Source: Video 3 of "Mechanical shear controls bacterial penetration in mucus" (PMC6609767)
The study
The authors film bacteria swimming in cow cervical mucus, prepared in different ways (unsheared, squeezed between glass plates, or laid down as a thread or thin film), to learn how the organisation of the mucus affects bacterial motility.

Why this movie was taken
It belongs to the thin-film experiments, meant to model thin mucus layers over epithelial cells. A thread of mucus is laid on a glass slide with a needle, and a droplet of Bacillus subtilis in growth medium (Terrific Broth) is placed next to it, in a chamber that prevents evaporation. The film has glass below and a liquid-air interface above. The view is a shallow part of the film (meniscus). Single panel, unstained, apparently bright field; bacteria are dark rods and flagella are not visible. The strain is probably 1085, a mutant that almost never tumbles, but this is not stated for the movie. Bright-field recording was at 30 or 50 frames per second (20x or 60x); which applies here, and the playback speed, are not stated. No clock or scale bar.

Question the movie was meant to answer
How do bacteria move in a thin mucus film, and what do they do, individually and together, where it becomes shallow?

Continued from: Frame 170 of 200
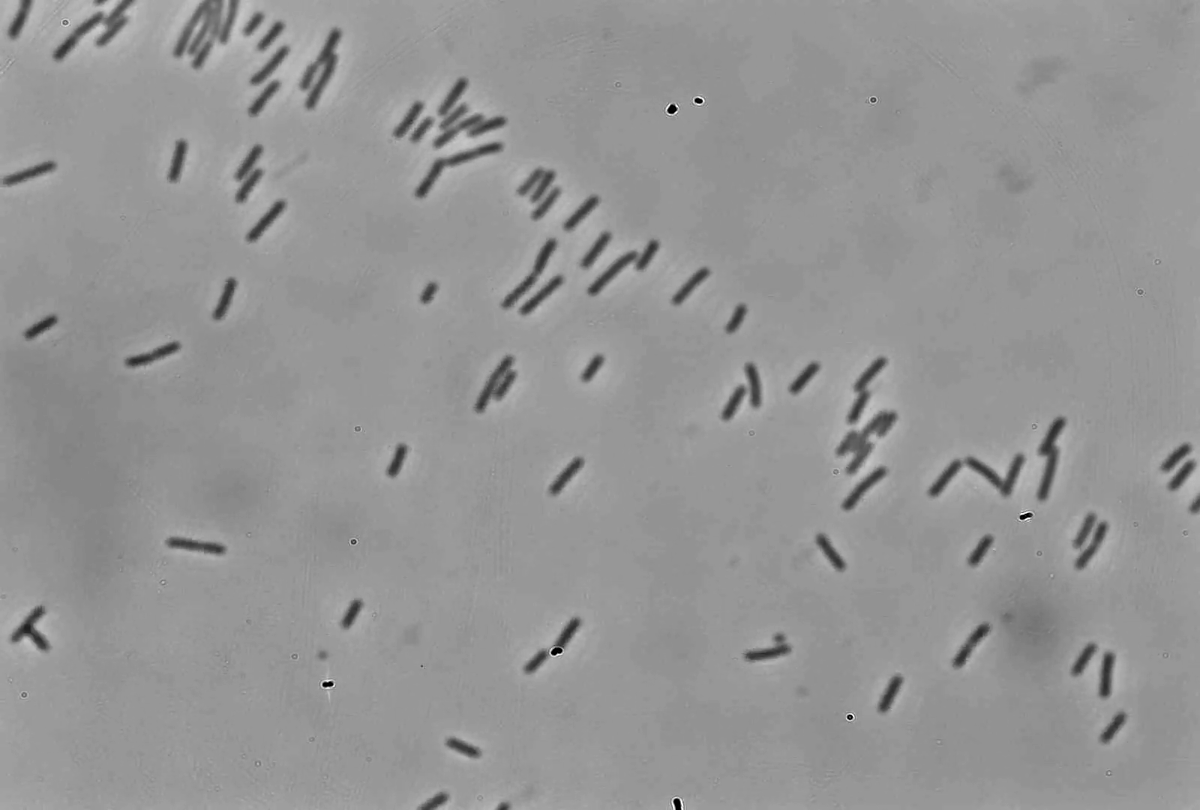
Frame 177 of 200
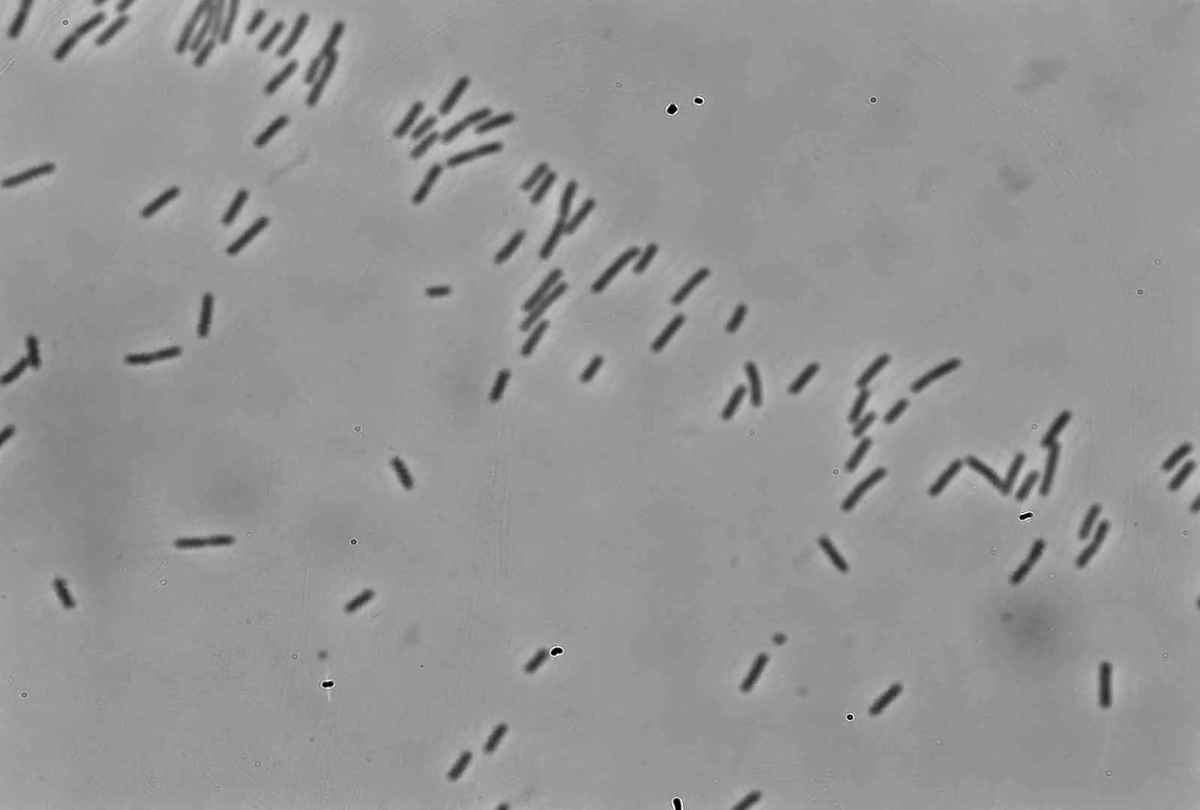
Opposed bacteria break their deadlock by sliding past each other. The longer member of the head-on pair pulls free within two frames and joins a group behind the central margin, while the shorter stays almost in place and swings slightly. Mutual blocking in my last note was therefore too simple: the short cell probably also stuck to the glass.

Traffic through that group runs both ways. Two rods advance in file, and the leader wedges against a margin cell; a rod retreating from the margin slides in, and behind it one member drops back and stops. Another rod backs out of a small neighbouring cluster, accelerating. A long rod creeps out of the lower dense cluster into a gap at the front that no cell had occupied before, and nearly stops there, so the empty side yields slowly rather than not at all; shallow film probably still outweighs its thrust.

Two anchored deep-film cells turn in opposite senses, then apparently swing back; elastic recoil of the attachment or a motor change is possible.

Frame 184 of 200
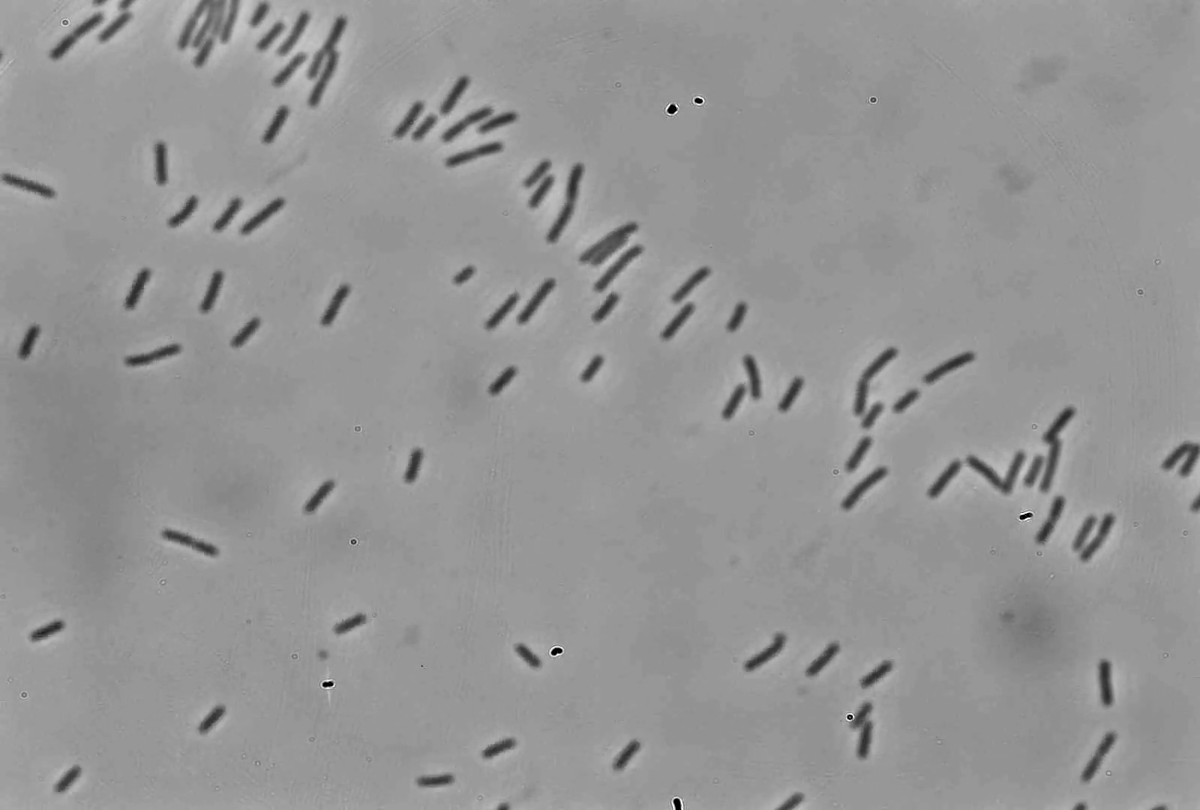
The bacteria retreat from the margin independently, even when they leave together. Two rods back out of the same upper cluster, axes nearly unchanged. The first keeps accelerating to more than a body length per frame, while its neighbour starts later and levels off slower. Easing drag with depth probably sets the general rise, and cell-specific thrust or local mucin the difference. A third retreating rod passes two pivoting cells without a lasting slowdown.

The central margin exchanges cells too. A rod behind it appears to squeeze into the front bundle as a short one backs out, though close packing blurs identities. Another leaves the adjacent cluster, speeds up and slides past a nearly stationary rod without pairing.

In deeper film, a cell lying crosswise behind the lower band swings round into the shared direction as it swims away from the margin. It probably freed itself from the glass; aligned mucin or the depth gradient could then have turned it. The front row barely advances, by less than a tenth of a body length.

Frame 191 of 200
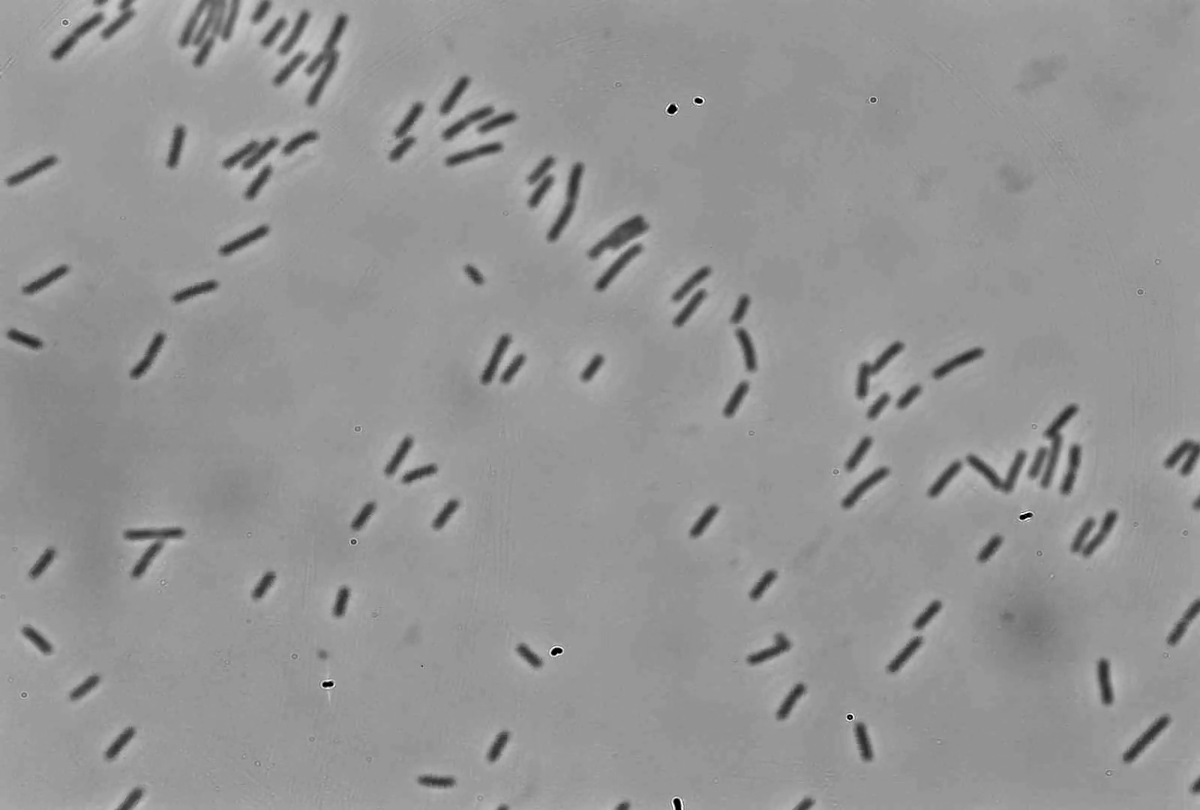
The bacteria also assemble groups a few body lengths behind the margin, so the depth limit is not the only place where traffic stops. Two swimmers from deeper film join a short cell behind the upper band, while another rod backs out and slides in among them. That short cell had just parted from its longer neighbour, which retreats briefly and slows.

Several retreating rods from behind the central margin fare differently. One gathers speed unobstructed; another slows and parks beside a stationary short cell; a third pauses, then slides past an anchored cell, which turns. Sticking, contact drag or capillary attraction could explain the parking. A bandward swimmer also nearly stops well short of the margin, again suggesting local sticking or mucin resistance.

Another retreating rod crosses an anchored cell, their overlap dark, supporting film deeper than one cell there. In the lower cluster, a rod creeps forward into the front row, while the margin as a whole hardly moves.

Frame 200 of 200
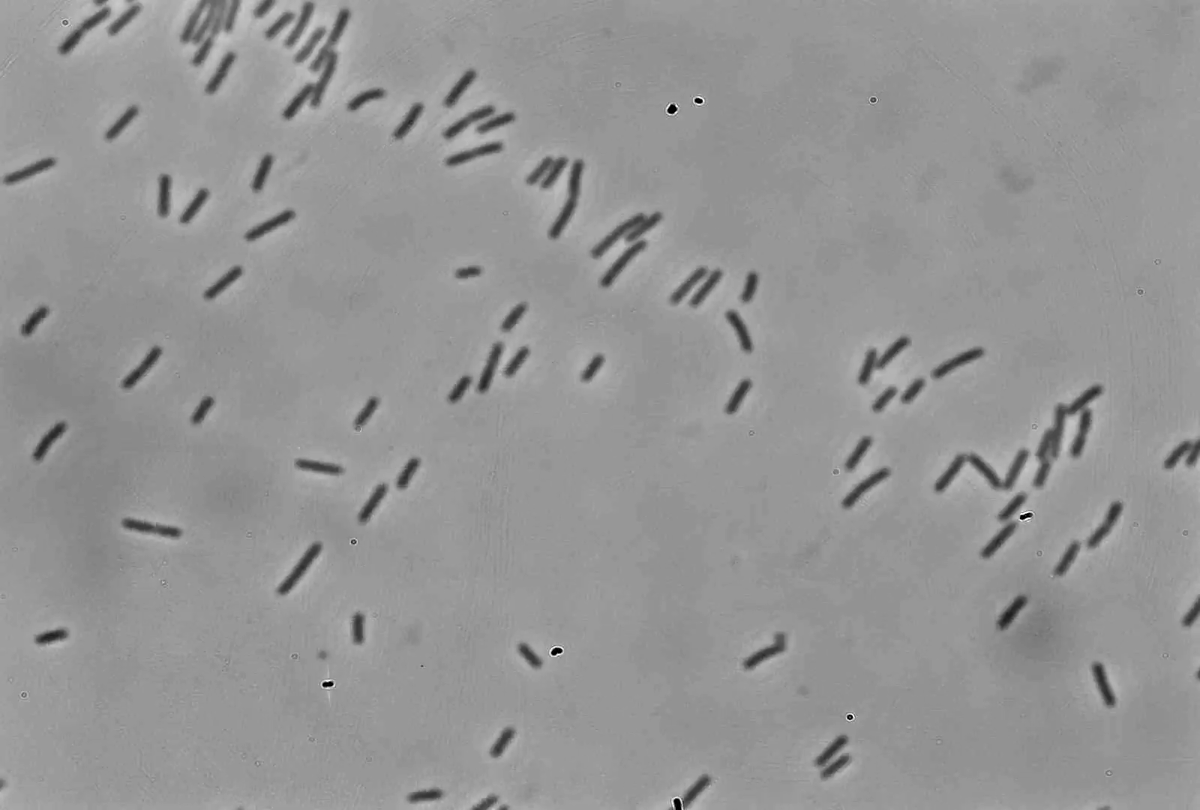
The group that formed behind the upper band disperses within these few frames, so my last note made traffic seem to stop there more firmly than it does. Two members creep to the margin, one backs away and parks beside an anchored cell, and one stays nearly in place: individual thrust outweighs any capillary attraction at that depth.

A swimmer from deeper film meets that anchored cell, slows and tilts it, then regains speed before slowing again at the margin; the anchored cell swings back, consistent with a flexible tether. Oppositely, a short rod leaves the margin, speeds up to more than a body length per frame and holds a steady pace with little change of axis.

Along the edge, staggered rods creep forward until they lie side by side. Three arrivals slow and stack behind the lower cluster, whose front rod edges outward while a nearby pair separates. Shared stalling, perhaps with capillary attraction, probably produces this packing. The front row ends nearly three body lengths beyond its starting line, and no single cell has broken far ahead.

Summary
*Bacillus subtilis* swims through a thin mucus film until, probably, shallow depth, surface tension and mucin outweigh flagellar thrust. Cells reach the margin (frame 18 onward), slow progressively, and park pointing toward the empty side. Many later retreat with little change of axis (clearest in frames 52–110, 130 and 153), speeding up to about a body length per frame. At least five cells can be followed both in and out along nearly the same axis, pausing from about 3 to 50 frames; only one clear approach-and-return U-turn is seen (frames 24–31). Several of these reversals happen about four or five body lengths short of the front (frames 58, 102), so stalling at the edge is not required. Neighbours move in opposite directions, so each cell drives itself. Stalled rods gather in side-by-side clusters that keep gaining and losing members. Behind them, anchored cells pivot and briefly obstruct swimmers (especially frames 130–200).

The front itself creeps. Against fixed specks it moves into formerly empty ground by about one body length by frame 64, two by frame 153 and nearly three by frame 200. No cell breaks away far ahead. Real times are unknown because frame rate and playback speed are not stated.

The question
Partly answered. In the deeper film, cells swim mostly along one shared axis, in both directions, and slip past neighbours or over anchored cells (frames 110, 150, 190). Toward the shallow side they slow, stall, and either creep or reverse (frames 58, 64–110, 130). Together they form loose, parallel clusters whose front shifts slowly outward (compare frames 1, 118 and 200). Clusters are temporary, so any capillary attraction is often weaker than thrust. Arrivals and retreats come in loose bouts, but this movie does not show them to be more regular than independent cells would produce. It does not show film depth, mucin strands or flagella. It therefore cannot separate capillary forces from mucin resistance, show what aligns the cells, or say whether bacteria cooperate to advance the front.

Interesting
1. The margin advances although individual cells stall. Some front cells creep by one or two body lengths while others hold still as the front passes them (a bent cell, frames 75–165), which argues against bulk sliding of everything in the film. Collective pushing, a secreted surfactant, or medium thickening the film could explain it; in *B. subtilis* colonies on agar, water surface tension restricts expansion until surfactin weakens it (PMC4616241). The advance is clear; the cause is unknown. Test: map thickness by interferometry with motile, non-motile and surfactin-deficient cells.

2. Cells escape without turning round. They probably reverse thrust by moving the flagellar bundle to the other pole: the study's companion movie of one cell with stained flagella shows the bundle trailing on the opposite side after reversal. A rarely tumbling strain could still do this, because jammed *E. coli* lacking the tumble signal CheY also reverse, without any motor switching (PMC7326100). I am confident of the backing out, but not of the mechanism in these cells. Test: label flagella and film cells as they slow, comparing known strains.

3. Anchored cells rotate, sometimes swing back, and sometimes appear to leave. Flexible attachment by a flagellum to the glass, or to mucin, could briefly hold bacteria in thin mucus. Pivoting is certain; the tether is a guess. Test: image labelled flagella and mucin, and compare coated with bare glass.

